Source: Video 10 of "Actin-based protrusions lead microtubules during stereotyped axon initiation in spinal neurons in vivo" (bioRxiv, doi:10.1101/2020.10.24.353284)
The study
The authors label single cells sparsely and at random in the spinal cord of living zebrafish embryos, by injecting mRNA for fluorescently tagged proteins at the 32-64 cell stage. They film the cells by confocal time lapse, with imaging starting from 16 hours post fertilisation. They ask where and how a new neuron begins its axon, and what the cytoskeleton and organelles do around that time.

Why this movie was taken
It is part of the description of cytoskeletal markers in individual neurons around the time of axon initiation, with no drug treatment stated. One neuron carries a membrane marker (grey) and lifeact-Ruby, which labels filamentous actin (F-actin; green). Left panel: merge of both. Right panel: lifeact-Ruby alone. Each frame is a transverse reconstruction from a confocal z-stack. Frames are 2 min apart; there are 61 frames, so about 2 h if none are repeated. Scale bar 10 µm. Body axes are not labelled in the frames supplied.

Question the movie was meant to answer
Where is F-actin in the neuron over time, and how does its distribution relate, in place and timing, to changes in the cell's shape and protrusions?

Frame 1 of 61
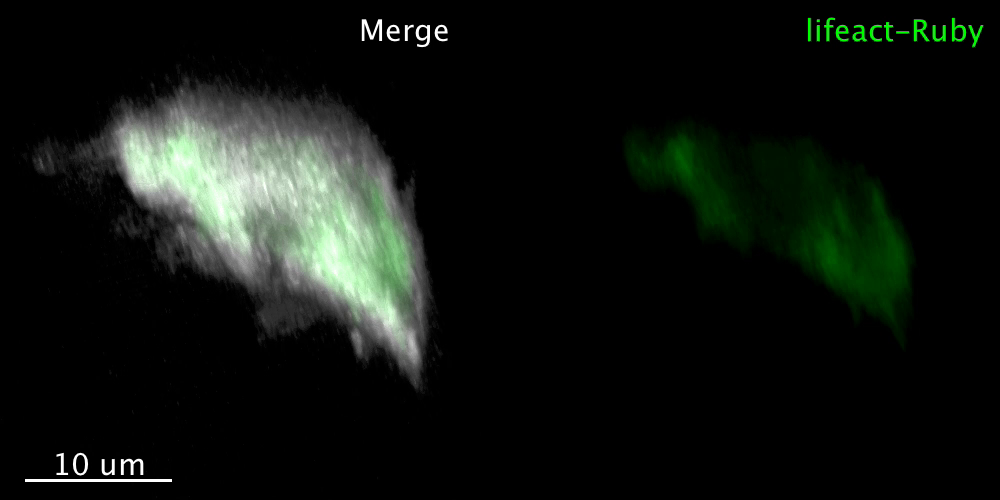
A single young neuron is being filmed in the spinal cord of a living zebrafish embryo, among unlabelled neighbours. In this tissue a newborn neuron first stretches between the apical and basal surfaces, then withdraws its apical attachment and two long basal protrusions. Its body becomes rich in filopodia, and most then send an axon ventrally straight from the cell body (PMC6584357). Actin filaments polymerising under the membrane can push out filopodia and lamellipodia, while actomyosin contraction pulls processes in. Lifeact-Ruby reports where filaments are abundant, but not whether they are pushing or contracting; the membrane marker shows the cell's outline. The movie therefore asks whether F-actin gathers at a site before, during or after a protrusion forms there.

At the start the neuron is already polarised in shape, with a broad wedge-shaped body, a thin process at one end and a tapered point at the other. F-actin is enriched towards both ends and weaker between them, probably where the nucleus sits. Faint membrane extensions along the concave side and the outermost thin process carry little detectable lifeact. The tapered point is probably baso-ventral, because a companion neuron in this study, reconstructed in the same view, starts its axon from the equivalent point; the axes are unlabelled here. One frame cannot tell whether the thin process opposite is a filopodium or a remnant of the apical attachment. No axon can be identified yet, and poorer resolution along z blurs fine filopodia.

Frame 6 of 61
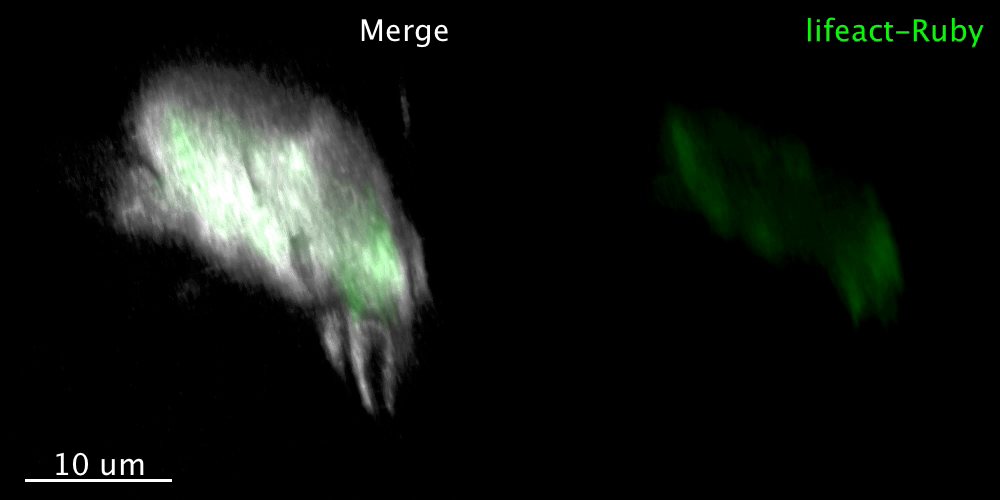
The neuron is exploring its surroundings with short-lived protrusions from both ends, and none has yet become an axon. At the tapered end, one thin finger extends by about 4 min, merges into a broader point, then gives way to at least three fingers, the longest close to 7 µm. The tip gains only about 2 µm in 10 min, so this is turnover of filopodia rather than sustained outgrowth.

F-actin persists at the base of these fingers throughout. Two lifeact points project there shortly before the separate fingers appear, consistent with local polymerisation feeding them, although a single such sequence cannot show that F-actin leads. The fingers themselves show little lifeact, perhaps because thin filament bundles fall below detection.

At the opposite end, the first thin process is lost within about 2 min, and a longer one reaches at least 9 µm from the body by 8 min and is gone 2 min later. Such rapid turnover fits filopodia rather than an apical attachment. F-actin there shifts within the body without marking one stable outgrowth site, and neither end yet holds clearly more F-actin than the other.

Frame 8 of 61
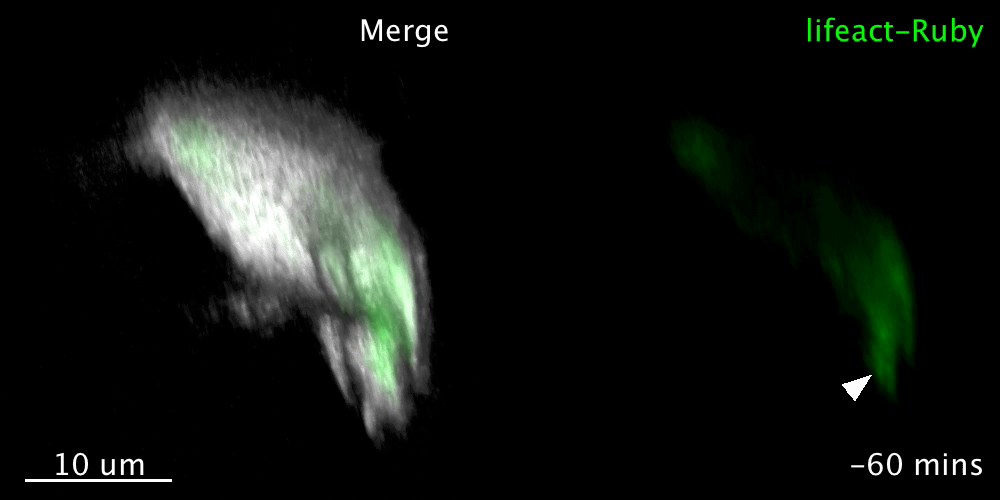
The neuron is concentrating F-actin in its tapered end and pushing it into the protrusion there. The lifeact front advances about 5 µm in 4 min, while the membrane tip gains only about 2 µm, so F-actin is filling space that membrane fingers had already explored. Some of those fingers give way to a broader, blunt process by 2 min, with lifeact first at its base and then along much of its length at the arrowhead. This weakens my earlier hint that F-actin leads: here thin membrane extensions come first and detectable F-actin follows. Local polymerisation could explain this, as could flow of existing filaments.

F-actin fades from the mid-body and shrinks to a compact patch at the opposite end, where the broad side extension has withdrawn. A faint new extension on the concave side carries no detectable lifeact. The on-screen clock reads −60 min, probably counting down to axon initiation, so this may be a precursor protrusion rather than the axon itself.

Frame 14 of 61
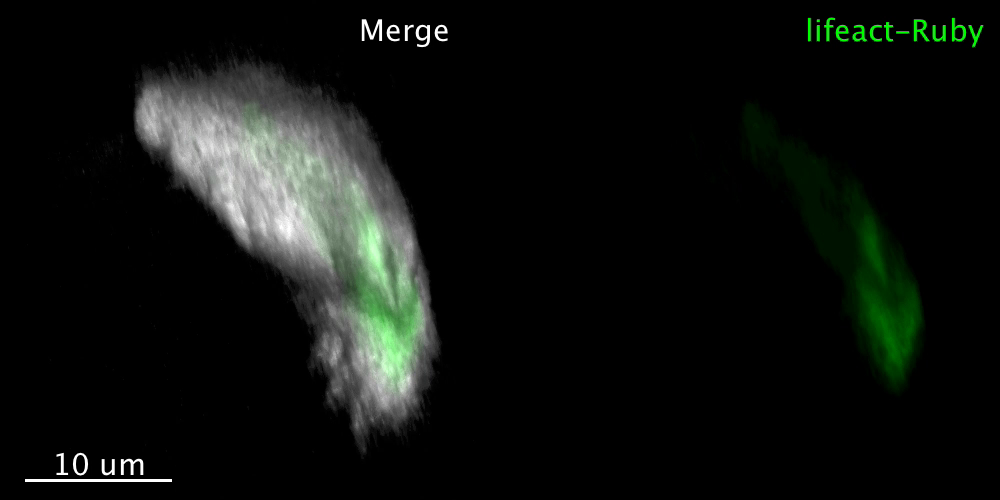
The neuron is consolidating its tapered end rather than lengthening it. Over about 8 min (the frame marked −60 min is held on screen, so two frames add no time), the separate fingers give way to a broader, blunter process, while both the membrane tip and the F-actin front end roughly where they began. The F-actin push I described earlier was therefore a brief advance, not the start of sustained outgrowth.

Within this end, lifeact first narrows to a point, then widens into a patch about 4 µm across, strongest about 2 min before the current frame. The leading finger is shortest at that moment, and a thin finger without detectable lifeact then reaches out again. The patch probably reflects a denser branched or contractile network at the base of the process; lifeact cannot separate these.

Elsewhere, the concave-side extension changes shape at 2 min and has largely withdrawn by 4 min, and the body becomes a smoother crescent. F-actin flickers at the opposite end, then is faint and displaced inward, leaving the blunt end without detectable lifeact. About two-thirds of the detectable F-actin now lies in the third of the cell nearest the tapered tip. This strengthens the bias toward one end, but no axon is identifiable yet.

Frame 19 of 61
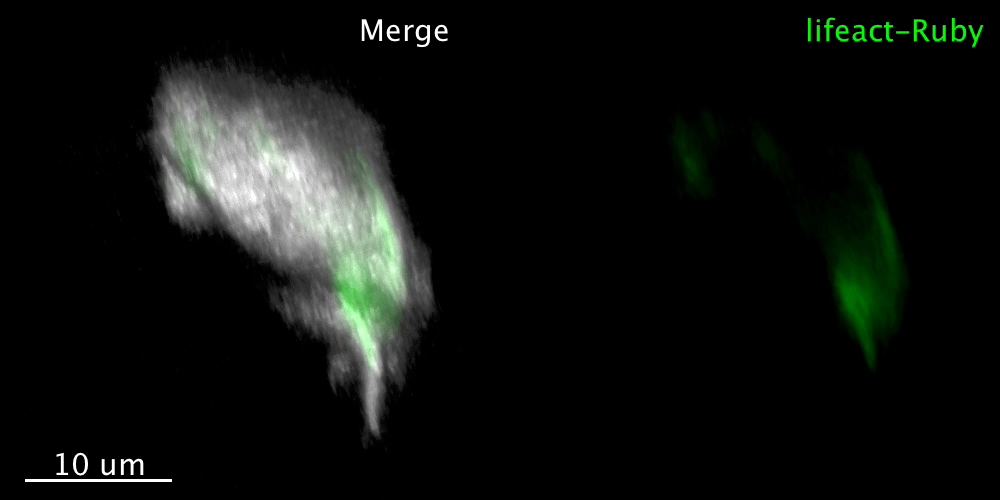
The neuron is remodelling its tapered end, replacing the blunt process with one straight, narrow protrusion. A side lobe forms at its base on the concave side within 2 min, briefly takes in some F-actin, then withdraws. By 8 min F-actin has gathered into a dense patch at the base. Over the next 2 min the narrow protrusion reaches about 3 µm farther, while F-actin tapers into its proximal part and leaves the last 5 µm or so without detectable lifeact. This order fits a basal network feeding a bundled core, but a new finger among fading veils would look similar. The tip only regains the reach of earlier fingers, and broad lifeact-poor membrane persists on both flanks, so this is not yet sustained axon growth.

The opposite end also stays active: a thin extension comes and goes within minutes, and F-actin reappears there in patches. The bias toward the tapered end holds all the same, because the third of the cell nearest its tip keeps about 60-73% of the detectable F-actin throughout. F-actin is thus persistent at this end but not confined to it, even though the protrusions it underlies come and go.

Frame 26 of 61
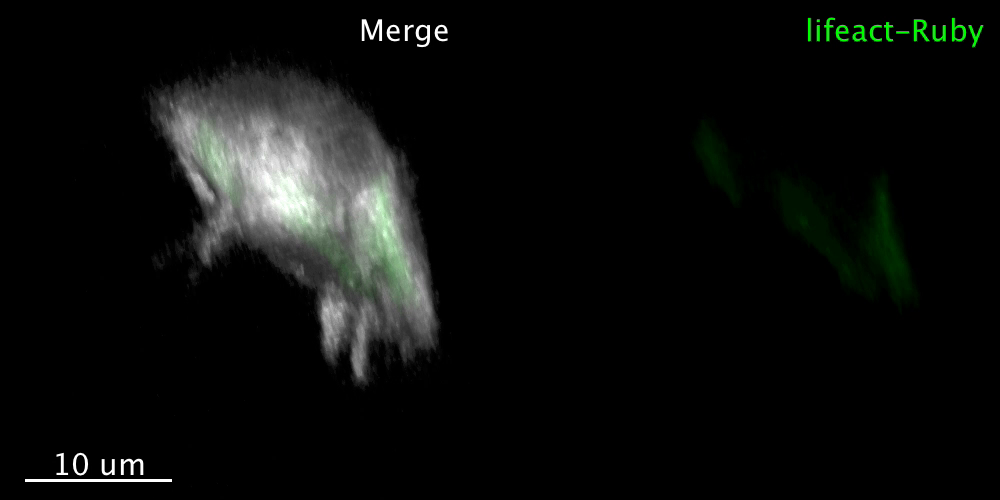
The neuron is dismantling the straight protrusion rather than turning it into an axon, and its exploration spreads again. The protrusion is gone within 2 min, and F-actin that had tapered into it is now a rounded basal patch. A similar patch preceded the protrusion, so a dense base does not by itself predict outgrowth; this weakens my idea of a basal network feeding a bundled core. Shorter fingers replace it, then the tip drops back again between 8 and 10 min, ending about 4 µm behind its starting reach.

F-actin retreats with it by about 5 µm, splitting into two arms by 10 min and ending mainly along the concave side and opposite flank, while the remaining fingers show no detectable lifeact. Total lifeact falls by more than half but the membrane signal by under a fifth, so lost focus alone does not explain the dimming; disassembly or bleaching of the Ruby tag could.

At the opposite end, F-actin nearly vanishes, brightens strongly by 8 min until its peak matches that of the tapered end, then fades, while short-lived membrane extensions appear nearby and along the concave side. Even at that flare the third of the cell nearest the tapered tip holds more F-actin, about 53% against 35%. The bias weakens but is not overturned.

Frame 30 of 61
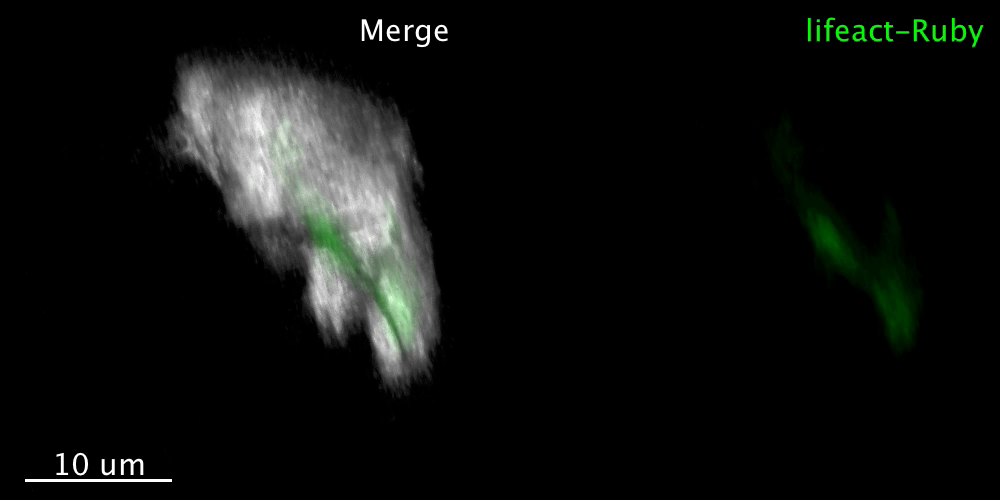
The neuron is drawing its F-actin back into the tapered end and along the adjoining concave side. Lifeact at the opposite end nearly disappears within 2 min, while the two arms converge toward the tapered base by 4 min. Over 8 min the F-actin front advances about 3 µm, but the membrane tip gains almost nothing. The end becomes broader as fingers give way to a blunt process, again filling territory that membrane had already explored.

The concave arm condenses into a dense, narrow band at the base of a membrane veil, which grows into a blunt lobe with little detectable lifeact. This band could be a branched network supplying the veil or an actomyosin cable shaping its base; lifeact cannot distinguish them. It brightens locally while total lifeact recovers only slightly, so filaments are probably being regrouped, and some bleaching remains possible.

The opposite end first becomes smooth, then puts out a small, lifeact-poor extension. About half the detectable F-actin lies in the third of the cell nearest the tapered tip, with most of the rest in the concave band next to it, so F-actin has left the far end but is now shared between two neighbouring sites. There is no sustained axon outgrowth yet.

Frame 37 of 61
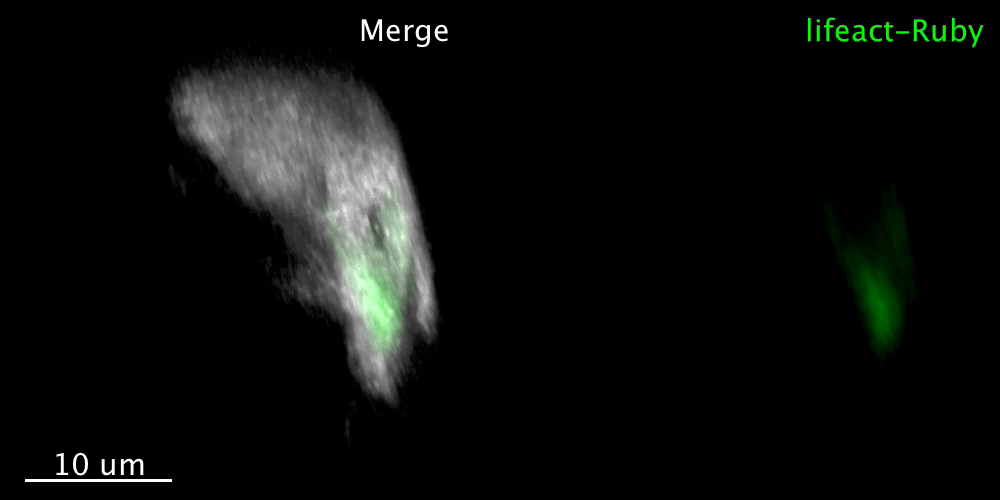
The neuron is pulling its F-actin together into one compact pool at the base of the tapered end, while the competing concave lobe withdraws. That lobe sharpens into a finger, blunts at 6 min, extends again by 10 min, then shrinks to a faint fringe. The lifeact band at its base also comes and goes, and the lobe collapses as the signal shifts into the tapered base at 12 min. Loss of actin support could explain this, but so could contraction drawing the network and lobe inward. Either way, the band did not sustain a branch there.

The main process narrows and its membrane reaches more than 4 µm farther by 8 min, when F-actin ends about 8 µm behind the tip. It then keeps only about 1 µm, with a faint wisp beyond, while the F-actin front ends almost where it began, so membrane again explores ahead of detectable F-actin.

The opposite end briefly extends about 5 µm, then becomes smooth and loses its faint lifeact. The third of the cell nearest the tapered tip now holds nearly 90% of the detectable F-actin, up from about half. Total lifeact has risen since its low early in this interval, so this is real focusing rather than weak signal elsewhere fading from view. F-actin is now nearly confined to one site, although the process has still not lengthened lastingly.

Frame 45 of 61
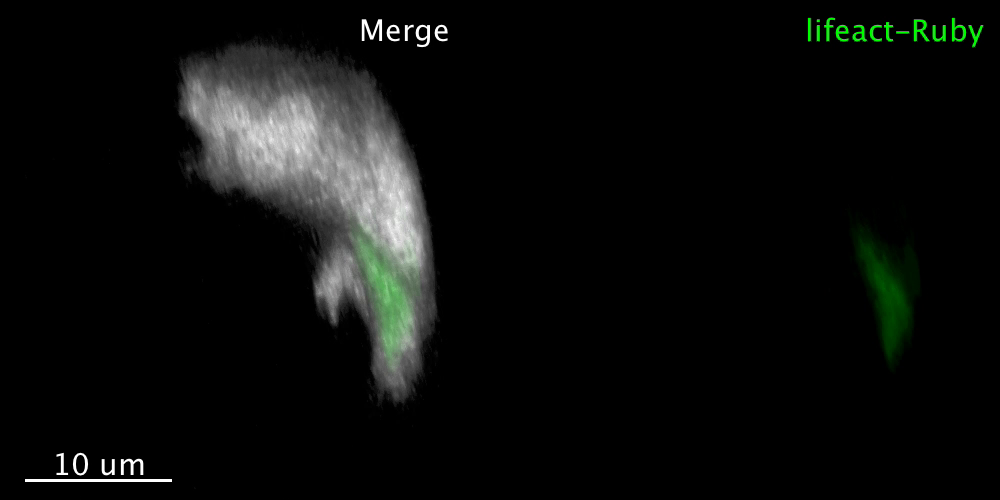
The neuron has probably begun its axon from the tapered end, although growth is still small. The clock reaches 0 min three frames into this interval, with the arrow on that tip, supporting my reading of it as timed to axon initiation. At that moment the end is a single sharp point lying about 1.5 µm behind its starting reach. Two minutes later it has broken into several blunt and thin fingers, and by 6 min after zero it is one process again, its tip merely back where it was (the frame at zero is held, so two frames add no time).

F-actin first extends up both flanks of the process base, then pools low in the process. Its front falls back about 2.5 µm by 2 min after zero, as the tip splits, then advances about 3 µm in 4 min while the signal becomes one tapering strip. Almost all the detectable F-actin, roughly 85-97%, stays in the third of the cell nearest this tip. Enrichment here long predates zero and is no unique trigger, but near-complete confinement arose only within about the last 10 min before it. Focusing of filaments toward one site, by assembly or flow, could therefore help make a protrusion last.

The concave lobe I called withdrawn re-forms and becomes a forked finger with little detectable lifeact, and the opposite end still makes brief extensions. F-actin focusing therefore has not silenced exploration elsewhere.

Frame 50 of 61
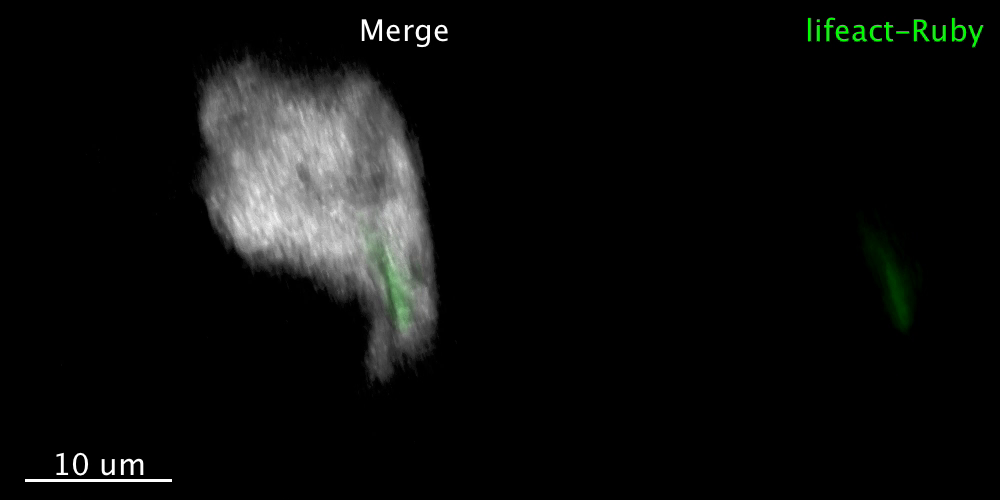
The neuron is rounding up its cell body beside the young process, which is held rather than lengthened. The crescent fills into a compact, broader body over about 10 min, and its concave margin bulges roughly 4 µm toward the process base. This could be rounding as cortical tension changes, or a shift of the nucleus and soma; neither nucleus nor myosin is labelled.

The concave forked finger shortens at 2 min, spreads into a broad lobe at 4 min, then shrinks and merges with the bulging body. F-actin gathers from a strip with a faint second arm into a dense basal patch at 6 min, then thins into a dimmer strip whose front falls back about 2 µm. The tip loses about 1.5 µm and becomes a thin finger beside a blunter shoulder. The strip points into the shoulder, leaving the finger without detectable lifeact.

The tip still retracts and re-explores, but the process itself and its F-actin persist. This suits a nascent axon: in another neuron of this study the new axon was maintained for about 30 min after its marked zero before growing. Lack of elongation here therefore does not argue against initiation.

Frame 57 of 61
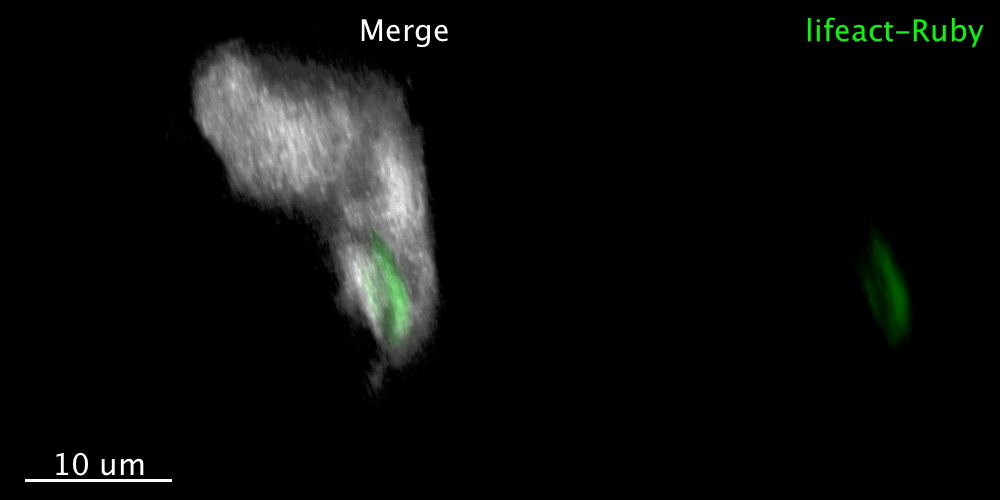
The neuron is sharpening the boundary between its cell body and the young process as the bulge subsides, with little gain at the tip. The concave margin retreats about 4 µm over 14 min, mostly by 10 min, leaving a narrower neck. The rounding was therefore reversible, perhaps driven by cortical tension or a shift of the nucleus. As the margin withdraws, a lifeact-poor extension sticks out from its far flank, breaks into faint fragments by 10 min, then disappears. It could be a retraction remnant or a failed protrusion.

F-actin stays confined to the process, changing from a split patch at 2 min to a thin strip at 10 min, then a brighter double strip. Its front ends about 1 µm ahead. The membrane tip reaches out, drops back at 6 min and ends with a thin lifeact-free finger. A concave lobe beside the process, evident by 10 min, precedes the fainter second strand, so membrane again leads detectable F-actin.

About 30 min after the marked zero the process has persisted without net lengthening, so what distinguishes it from the earlier protrusions is endurance rather than length.

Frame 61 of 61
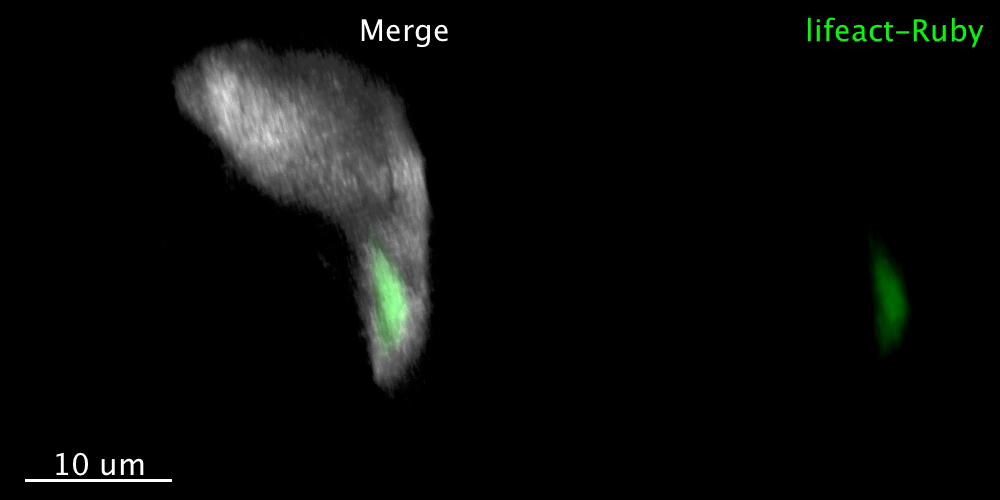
The neuron is consolidating its young process into a single tapered, F-actin-filled extension rather than lengthening it. Within 2 min the two lifeact strands give way to one patch, whose front moves about 1.5 µm toward the tip. At the same time the blunt shoulder fills out almost to where the thin finger had reached. The front then falls back and partly recovers, ending less than 1 µm ahead. The strands may have been bundled together, or one disassembled; lifeact cannot distinguish these. A thin lifeact tail reaches back toward the body, is longest at 4 min and shortens over the next 4 min.

The concave side lobe shrinks and is absorbed or withdrawn, so its second strand did not support a lasting branch, and the process base narrows from about 7 to 5 µm. The opposite end meanwhile draws out about 1 µm without detectable lifeact, restoring a smooth crescent.

About 38 min after the marked zero, the process persists with essentially all detectable F-actin inside it. Thin membrane extensions often explore first and detectable F-actin fills in behind. F-actin thus marks the favoured site without predicting each protrusion; whether it also supports later elongation cannot be judged, because the process has not yet begun to lengthen.

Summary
This young neuron tests its surroundings with short-lived protrusions while gradually concentrating F-actin into the end that becomes its process. Two stretches are held on screen, so the movie covers about 112 min. At first lifeact lies toward both ends of the wedge-shaped body. By 14 min (−60 on the clock) the third of the cell nearest the tapered tip holds over half of it. That end then keeps the largest share throughout, even when F-actin flares at the opposite end (40 min), splits into two arms (46 min) or forms a band beside a rival concave lobe (54 min). By 66-68 min nearly 90% has pooled at the tapered end. The clock's zero, with an arrow on the tip, falls at 74 min. The tip splits briefly, then F-actin forms a tapering strip in one process. The body rounds and flattens again, the side lobe is lost, and by 112 min (+38) one process remains, with essentially all detectable F-actin inside it. Its tip is no farther out than at the start, so the movie shows site selection and holding of a new axon, not its elongation. Polymerisation, flow and contraction probably contribute, but none was measured.

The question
Largely answered for place, partly for timing. F-actin changes from two-ended (frame 1) to persistently enriched at the tapered end (from frame 7), then nearly confined there (from frame 36, about 8 min before zero). Enrichment thus precedes the lasting process by an hour, and confinement by minutes. This agrees with zebrafish Rohon-Beard neurons, where F-actin accumulates before the peripheral axon emerges (PMC3121664). Individual protrusions follow another rule: membrane fingers often extend before detectable F-actin fills their territory (frames 6-8), and dense basal patches can disperse without lasting outgrowth (frames 19-26). F-actin thus marks the favoured site without predicting each protrusion. Lifeact dims severalfold, faint signal can be missed, and this is one cell, so cause remains unresolved.

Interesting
1. The process becomes distinct by losing its neighbours, not by lengthening: its base narrows from about 9 to 5 µm between frames 37 and 61 as the lobe and bulging body withdraw. Cortical contraction may sculpt the early axon. Fairly sure of the shape change, unsure of the cause; cell rotation could contribute. Test with a myosin reporter, a nuclear marker and local myosin inhibition.

2. Detectable F-actin ends roughly 2-6 µm behind the membrane tip, typically a little over 3 µm. Lifeact may mark a stabilising core, with sparse filaments at the front below detection. In companion movies few microtubule plus-ends enter the nascent axon, and an actin-rich axon-like process forms under nocodazole, so this core may hold the process largely without microtubules. Sure of the gap, unsure of its meaning. Test with a second actin reporter, faster imaging and local actin disruption after zero.

3. A lobe repeatedly forms on the concave side near the process base and fails (around frames 15, 30-35, 43-47 and 55-57), usually with F-actin at its base or flank rather than filling it. It could be a rival axon site near an external cue, or a weak spot in the cortex. Sure it recurs, speculative about why. Test by labelling neighbours and basal lamina, and by locally activating Rac there.

